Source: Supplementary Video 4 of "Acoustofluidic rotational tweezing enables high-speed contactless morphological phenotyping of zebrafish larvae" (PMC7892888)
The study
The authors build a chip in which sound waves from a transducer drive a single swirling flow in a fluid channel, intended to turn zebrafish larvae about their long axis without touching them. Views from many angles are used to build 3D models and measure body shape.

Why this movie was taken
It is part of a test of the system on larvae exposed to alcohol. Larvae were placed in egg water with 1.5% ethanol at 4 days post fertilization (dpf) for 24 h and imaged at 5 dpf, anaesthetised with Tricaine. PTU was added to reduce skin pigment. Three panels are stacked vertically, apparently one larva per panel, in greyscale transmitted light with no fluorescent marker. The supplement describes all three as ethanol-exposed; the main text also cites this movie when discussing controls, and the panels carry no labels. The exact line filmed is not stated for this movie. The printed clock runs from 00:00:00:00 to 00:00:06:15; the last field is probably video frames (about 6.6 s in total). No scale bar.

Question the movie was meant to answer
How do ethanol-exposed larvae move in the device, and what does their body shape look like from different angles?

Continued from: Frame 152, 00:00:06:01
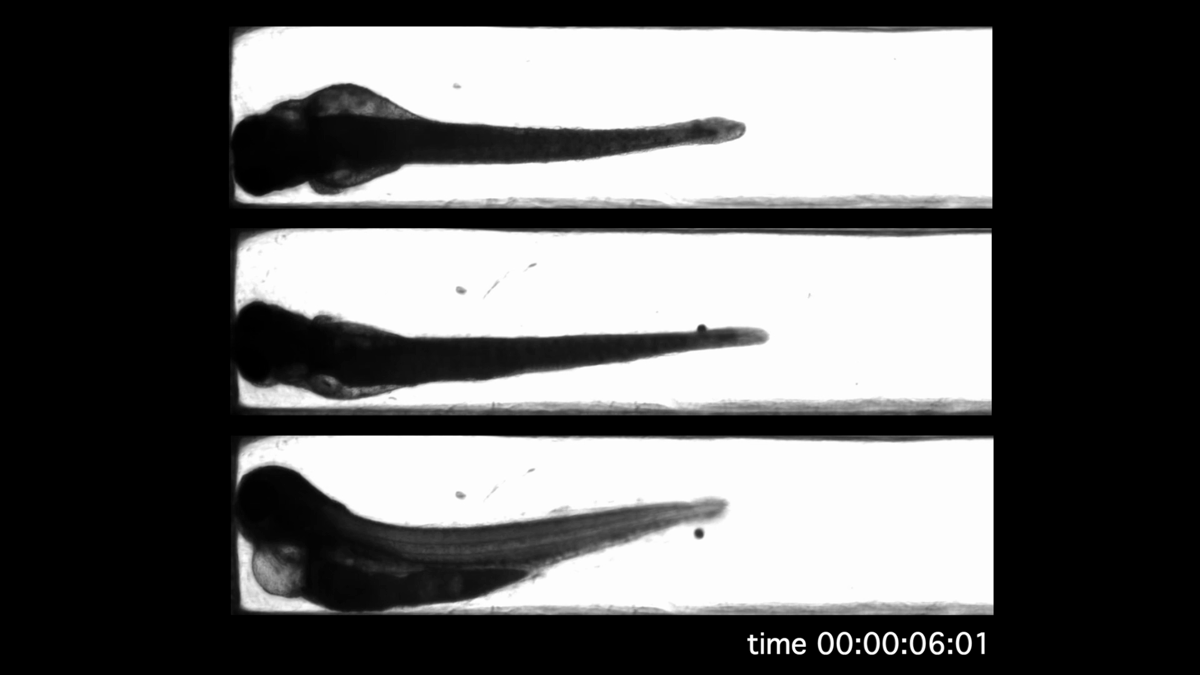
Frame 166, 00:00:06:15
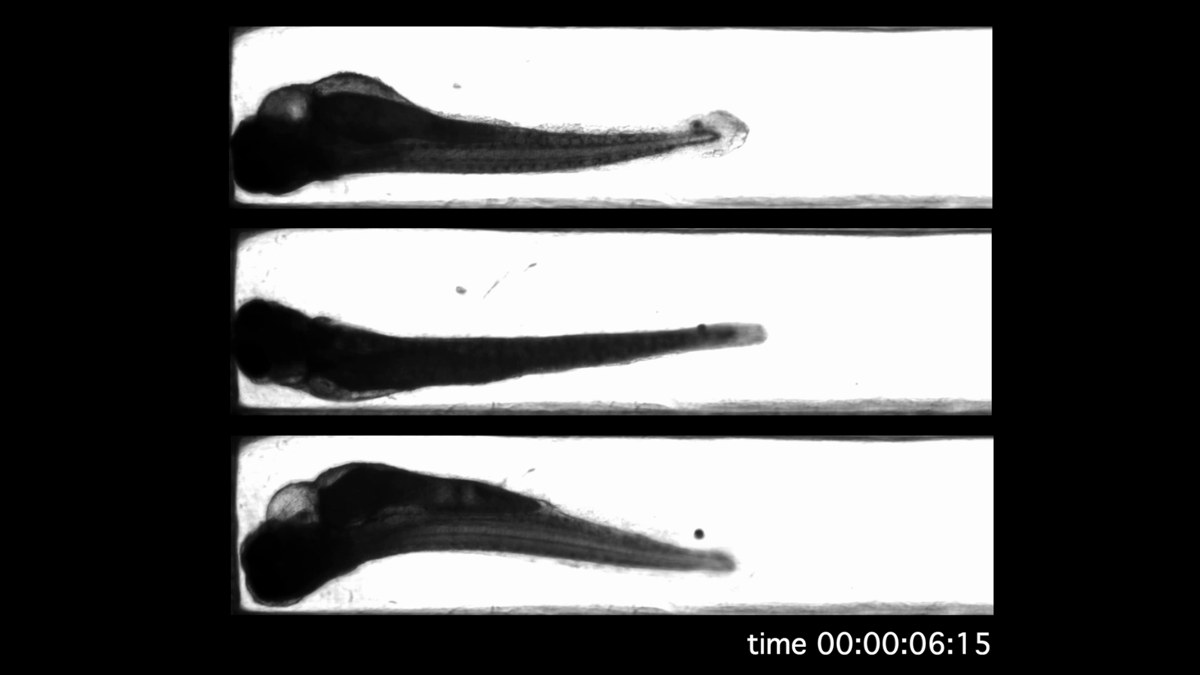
The three larvae end as they began, rolling passively in the acoustic flow and keeping their own shapes. The top and middle animals complete about one turn in roughly half a second, while the bottom one goes from belly-down to belly-up in about 0.4 s, slower than the 0.3 s it took for the same half turn early on.

The bottom larva spends much of that half turn in an oblique to dorsal or ventral view, its tail swinging against the channel wall before moving away. Its trunk stays nearly straight as the whole body tilts, so this is a wobble and not a swimming bend. A bent body probably cannot spin cleanly about one line, and drag at the wall may add to its slowness, although this remains the faster half of its turn.

Pericardial distension persists in every larva and lordosis in the middle and bottom ones, while the top larva keeps only its slight ventral tail angle. Stable oedema and fixed bends remain the best-supported readings. Ethanol toxicity fits, but without an identified control this movie cannot establish the cause.

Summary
In the acoustic flow, three anaesthetised larvae turn about their long axes while bent and swollen tissues keep their shape. Tricaine at usual doses mainly blocks nerve sodium channels (PMC4121177), and the absence of swimming bends fits passive rolling; in the study's first movie a larva lies still until the sound is switched on. From belly-down profile at 00:00, the larvae pass through one face (about 00:03), belly-up profile (00:06 to 00:10), the opposite face and back. Views always recur in the same order, so each larva turns continuously in one direction and does not rock; which face is dorsal remains unclear. The top larva takes about 0.54 s per turn on the printed clock and the middle one 0.51 s, about 12 and 13 turns in all. The bottom larva slows from about 0.80 to 0.92 s per turn. In all three, belly-down to belly-up takes only about 40% of the turn. Distended pericardial sacs, bulky yolk regions and axial curves return in each profile. These features were present before rolling and did not visibly progress.

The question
The movie partly answers the question. It shows the movement clearly: anaesthetised larvae roll as whole bodies, with larva-specific speed and, in the bottom one, a wobble that carries the tail against the wall each turn. Profiles at 00:00, 01:14 and 06:15 show pericardial distension and bulky opaque yolk or gut in all three. The middle and bottom larvae have lordosis, turning the back outline by 20 degrees or more, while the top tail drops about 11 degrees, close to the 6 degrees of a 5 dpf larva filmed elsewhere in the study and not described as exposed. That larva also lacks the sac bulge. Dorsal or ventral views (00:03, 00:10) show nearly straight trunks and paired flank bulges, so curvature is mainly dorsoventral. In other work 1.5% ethanol from 4 dpf is about the half-maximal dose for lordosis and oedema (PMC3759341). The bodies therefore fit exposure, but without panel labels or a matched control this movie cannot establish that ethanol caused these features, nor whether body shape explains the speed difference. Without a scale bar, absolute sizes are unavailable.

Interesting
1. All three larvae have pericardial distension, but only the middle and bottom ones have lordosis. Oedema can therefore occur without the axial bend, so the two may arise separately. I am confident of the shapes, not the cause. Time-lapse of individual exposed and control siblings, with notochord-sheath and muscle labelling, would test this.

2. No larva shows the dark oval beneath the notochord that is probably an inflated swim bladder in larvae not described as exposed; instead there are pale strips or bands above the yolk or gut. Zebrafish fill the bladder by gulping air at the surface (PMC9882242), so failed inflation, later deflation or malformation are all possible. I am fairly sure inflation is absent. Imaging the same larvae before exposure and after washout with surface access could separate these.

3. Translucent bulges sit on both flanks, behind and apparently separate from the pericardial sac. Their smooth outline runs back into the trunk, unlike the thin free pectoral fins and flush flanks of the comparison larva, so they are probably fluid-swollen body wall with a folded fin at the front. I am confident they are bilateral and moderately sure of the fluid. A skin-membrane reporter with optical sectioning would confirm it; vascular tracer leakage would test whether the fluid comes from leaky vessels.

4. The bottom larva slows by about 15% over the movie while the other two hold their pace. Repeated tail contact with the wall is one candidate, falling drive another. Rolling the same larva in a wider channel at fixed drive would test this.

